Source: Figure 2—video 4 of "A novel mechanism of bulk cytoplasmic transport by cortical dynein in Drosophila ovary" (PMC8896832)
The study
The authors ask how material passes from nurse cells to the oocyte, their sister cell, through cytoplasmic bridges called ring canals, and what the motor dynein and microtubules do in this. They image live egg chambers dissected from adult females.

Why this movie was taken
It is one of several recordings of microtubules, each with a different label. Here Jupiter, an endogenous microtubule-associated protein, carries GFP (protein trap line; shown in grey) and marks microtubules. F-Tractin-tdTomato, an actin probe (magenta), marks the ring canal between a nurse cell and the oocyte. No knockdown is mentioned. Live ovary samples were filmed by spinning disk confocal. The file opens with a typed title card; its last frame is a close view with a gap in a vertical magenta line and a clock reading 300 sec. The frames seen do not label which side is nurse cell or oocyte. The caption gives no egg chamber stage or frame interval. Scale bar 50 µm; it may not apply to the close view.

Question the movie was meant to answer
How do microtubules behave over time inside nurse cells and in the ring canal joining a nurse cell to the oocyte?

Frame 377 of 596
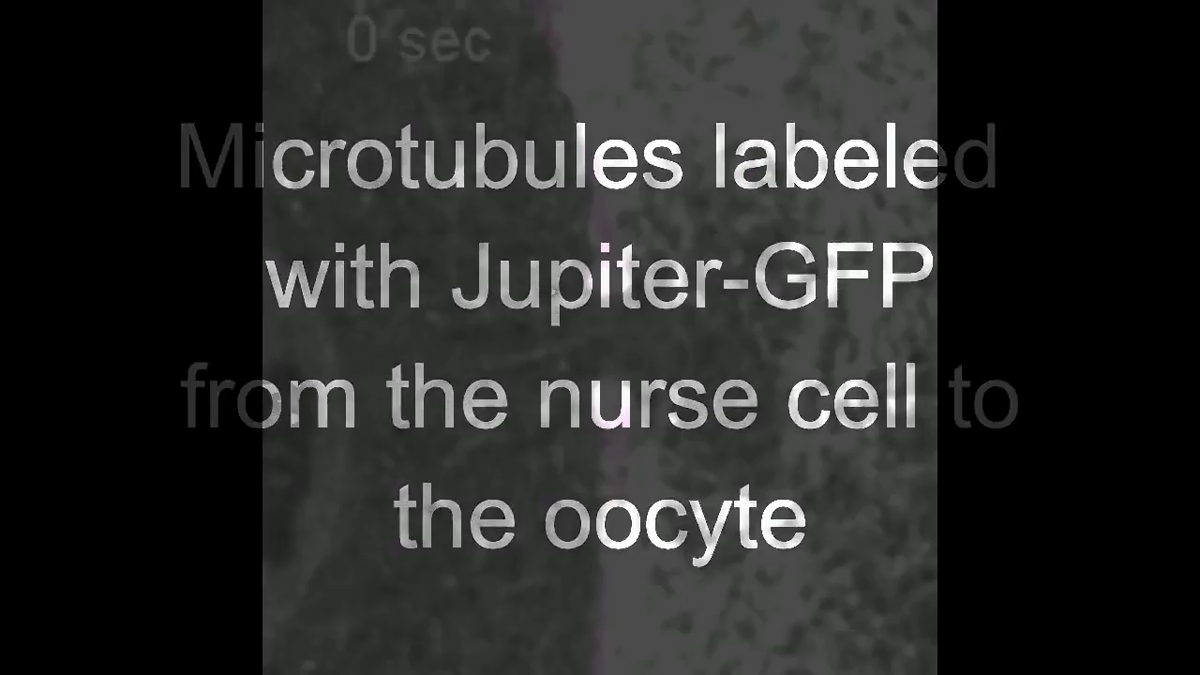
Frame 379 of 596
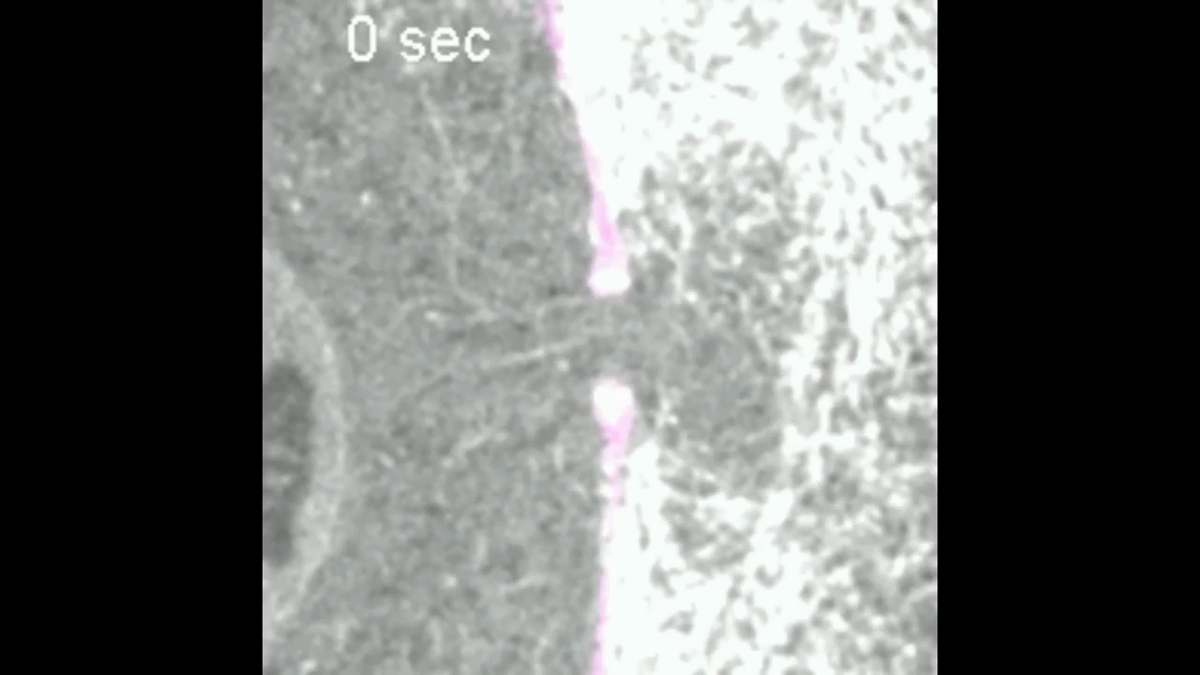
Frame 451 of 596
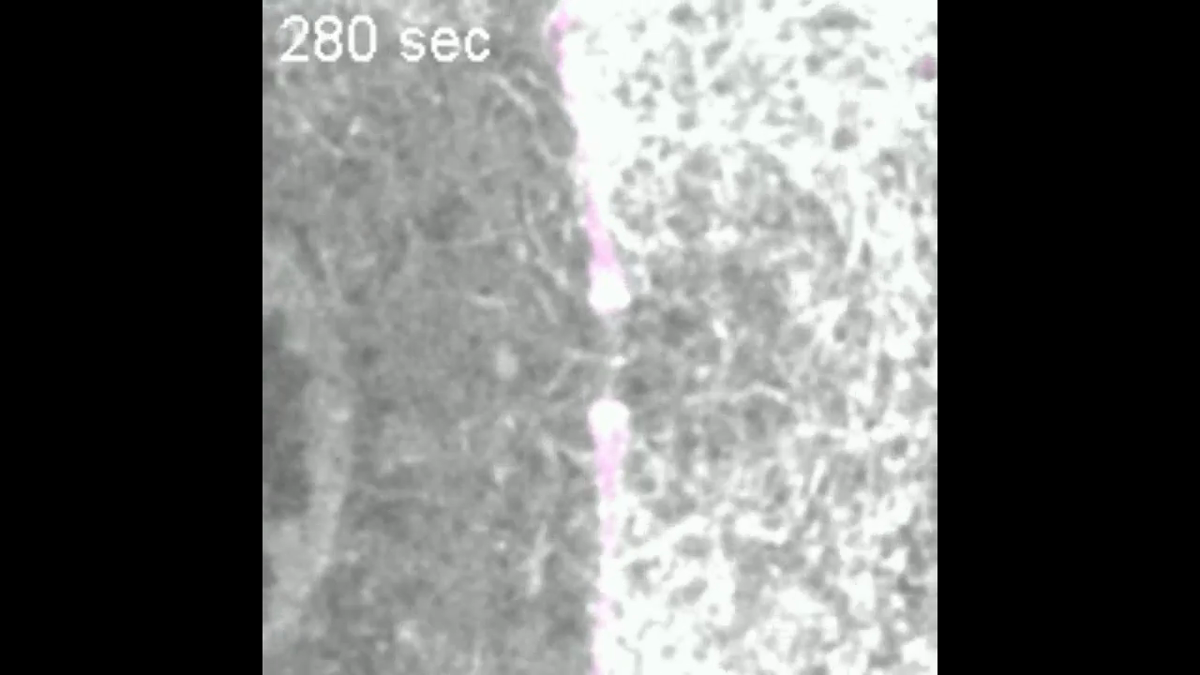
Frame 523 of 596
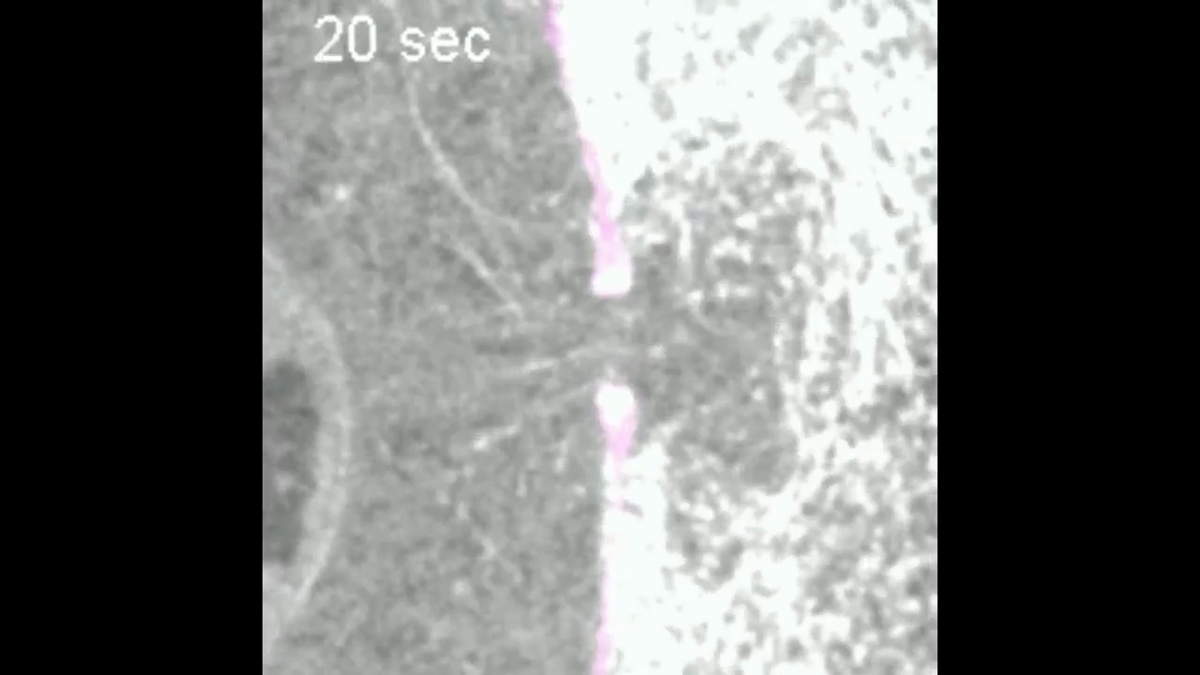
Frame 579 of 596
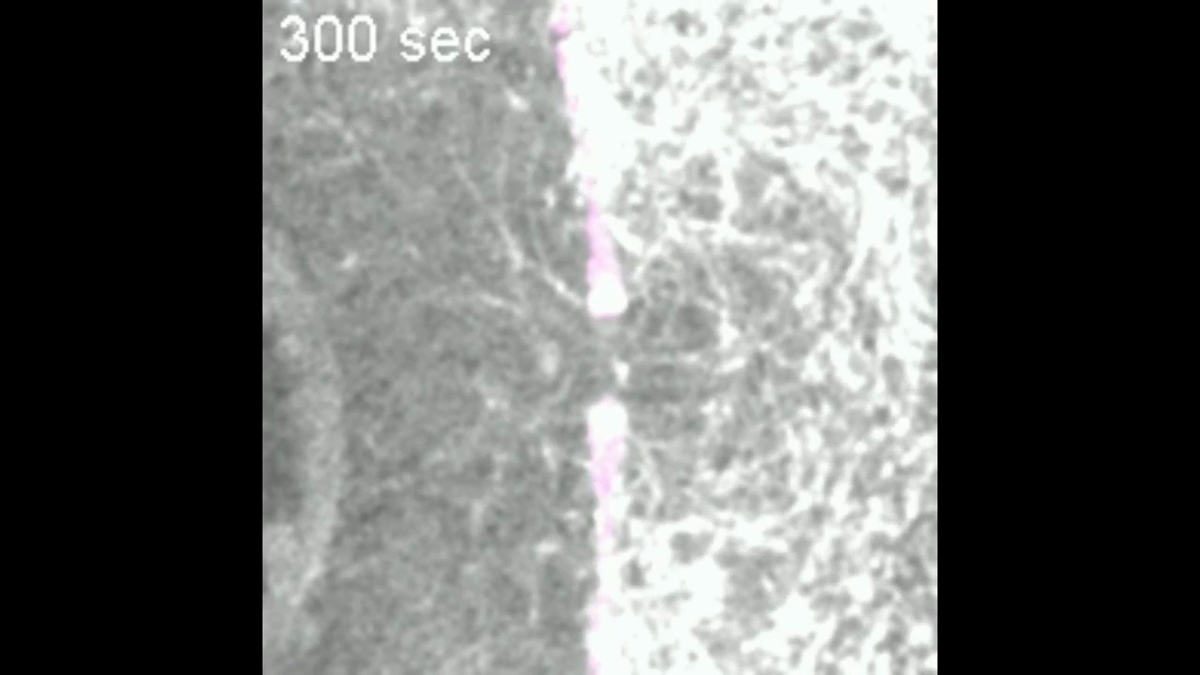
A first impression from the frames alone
Microtubules, dark patches and a bright body move into the oocyte together, as if the cytoplasm passes as a whole. Frames: texture in the canal mouth moves inward at about 55-120 nm/s while the F-Tractin rims stay still and cytoplasm round the nurse-cell nucleus shows little net motion. Dark patches between strands keep pace with the strands. A rounded Jupiter-bright body, visible near 280 sec, nears the canal at about 90 nm/s. Established: cargo is usually pictured as walked by dynein along fixed microtubules. Inference: if unlike objects share speed and direction, supply includes advection of bulk cytoplasm with its microtubules, so cargo would not need its own motor to pass. Whether microtubules or cargo drive the flow, or pressure drives both, is open.

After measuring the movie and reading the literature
Cytoplasm flows into the fly egg in bulk
In one bridge between a nurse cell and a fly egg cell, microtubule-labelled material drifts into the egg while the bridge wall stays still, which fits the bulk flow that the source paper itself reports and tests.

What failed comes first. The first reader saw microtubules, dark patches and a bright body heading into the oocyte together. "Together at one speed" is not established by my measurements. In the one canal where I could compare two labels, mitochondria drifted inward at 12-24 nm/s while EMTB microtubules peaked at zero. The conclusion, bulk flow, is nevertheless the central and well-tested claim of the source paper.

A growing fly oocyte is fed by its nurse cells through ring canals. The close view is one five-minute recording of one canal, shown three times with different frames dropped, so I merged the replays. Texture in this canal drifts toward the oocyte at about 30 nm/s, in the throat at about 60, and just inside the oocyte at about 45-50. The actin rims stay still, cytoplasm near the nucleus and below the canal shows no drift along that axis, and reversing time reverses the sign. The region above the canal was not perfectly still (28 nm/s at the longest lag). An imposed shift was recovered. The drift is real, but the quoted 55-120 nm/s fits selected fast features better than the average.

Dark patches drift in the same direction as bright strands, yet in a single-label image they are largely the gaps between strands. Single-spot tracking could not settle it. The one bright body speeds up from about 50 to 116 nm/s, and the movie ends with it about 3 um short of the rim; its entry is not seen.

In two further canals, inert GEM particles (21-33 nm/s) and mitochondria also drift inward in the lumen, although GEM drift in the throat was zero. In one dynein-knockdown egg chamber microtubule texture is nearly frozen compared with one control. I did not measure the myosin knockdown.

The paper reports and plots this. Figure 2E is a kymograph from this recording. Figure 2H gives near-identical speeds for microtubules and small particles, 2-5 times faster than my pooled values. Figure 3 contrasts individual transport with flow and tests it with inert particles. In the paper, dynein knockdown strongly reduces the movement, myosin-II loss does not, and a gliding-only kinesin at the cortex partly restores oocyte growth. What drives the flow is thus answered by the paper's genetics, not by this movie. An earlier paper shows dynein-dependent transport of microtubules during oocyte choice, a different stage.

Verdict: real drift, ordinary finding, fully anticipated by its source.

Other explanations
1. Myosin-II pressure, as in dumping (about 4% as main driver). For: pressure also carries everything. Against, all from the paper: nurse cells still grow, flow kept in zip-RNAi and strongly reduced in dynein-RNAi. Not measured by me.
2. Cargo walking on moving microtubules with its own motors (about 5%). For: the paper cannot fully exclude it from organelle movies, and my mitochondria outpaced EMTB microtubules. Against: GEM particles drift in the lumen; gliding-only kinesin-14 restores mitochondrial flow.
3. Microtubule growth or treadmilling seen as motion (about 5%). For: one MAP label, no fiducial marks, and EMTB drift was zero in the lumen. Against: the paper's photoconverted tubulin and GFP-Patronin; GEM and mitochondrial drift.
4. Stage drift or registration artefact (about 1%). For: the region above the canal was not exactly zero at 15 s. Against: rims and other regions near 0.
5. On the sub-claim only: dark patches are the image complement of the strands rather than organelles (about 70%, inferred).

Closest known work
Nearest: PMC8896832 (the source, opened): same recording and same conclusion, with inert particles, organelles, dynein and myosin knockdowns and an artificial motor. Left as new: nothing beyond noting one bright body and the dark patches, neither of which establishes anything. PMC7612008 (opened): dynein-dependent transport of Patronin-stabilised microtubules into the future oocyte in the germarium; same motor and direction, much earlier stage, about oocyte choice and not bulk flow. PMC6403103 (search abstract only): cytoophidia pass from nurse cells to oocyte through ring canals. PMC5688094 (abstract only): advection inside the oocyte from actin and microtubules.

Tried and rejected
Single-spot tracking: barely different from shuffled frames, bright-dark correlation 0.1-0.3, so it failed to see the drift and counts neither way. Dark patches as an independent tracer: rejected, one channel. Texture beside the bright body: 250 (edge of range) and 10 nm/s with weak peaks, unusable. A check synthetic control printed (14, 5) because of a wrong window offset; a check is the valid control. One script failed on an import. Shared-canal mitochondria versus EMTB: against equal speed, possibly biased to zero, and the microtubule-panel scale-bar detection was inflated. Shuffle control in a check was run for the unsplit signal only. zip-RNAi flow was not measured.

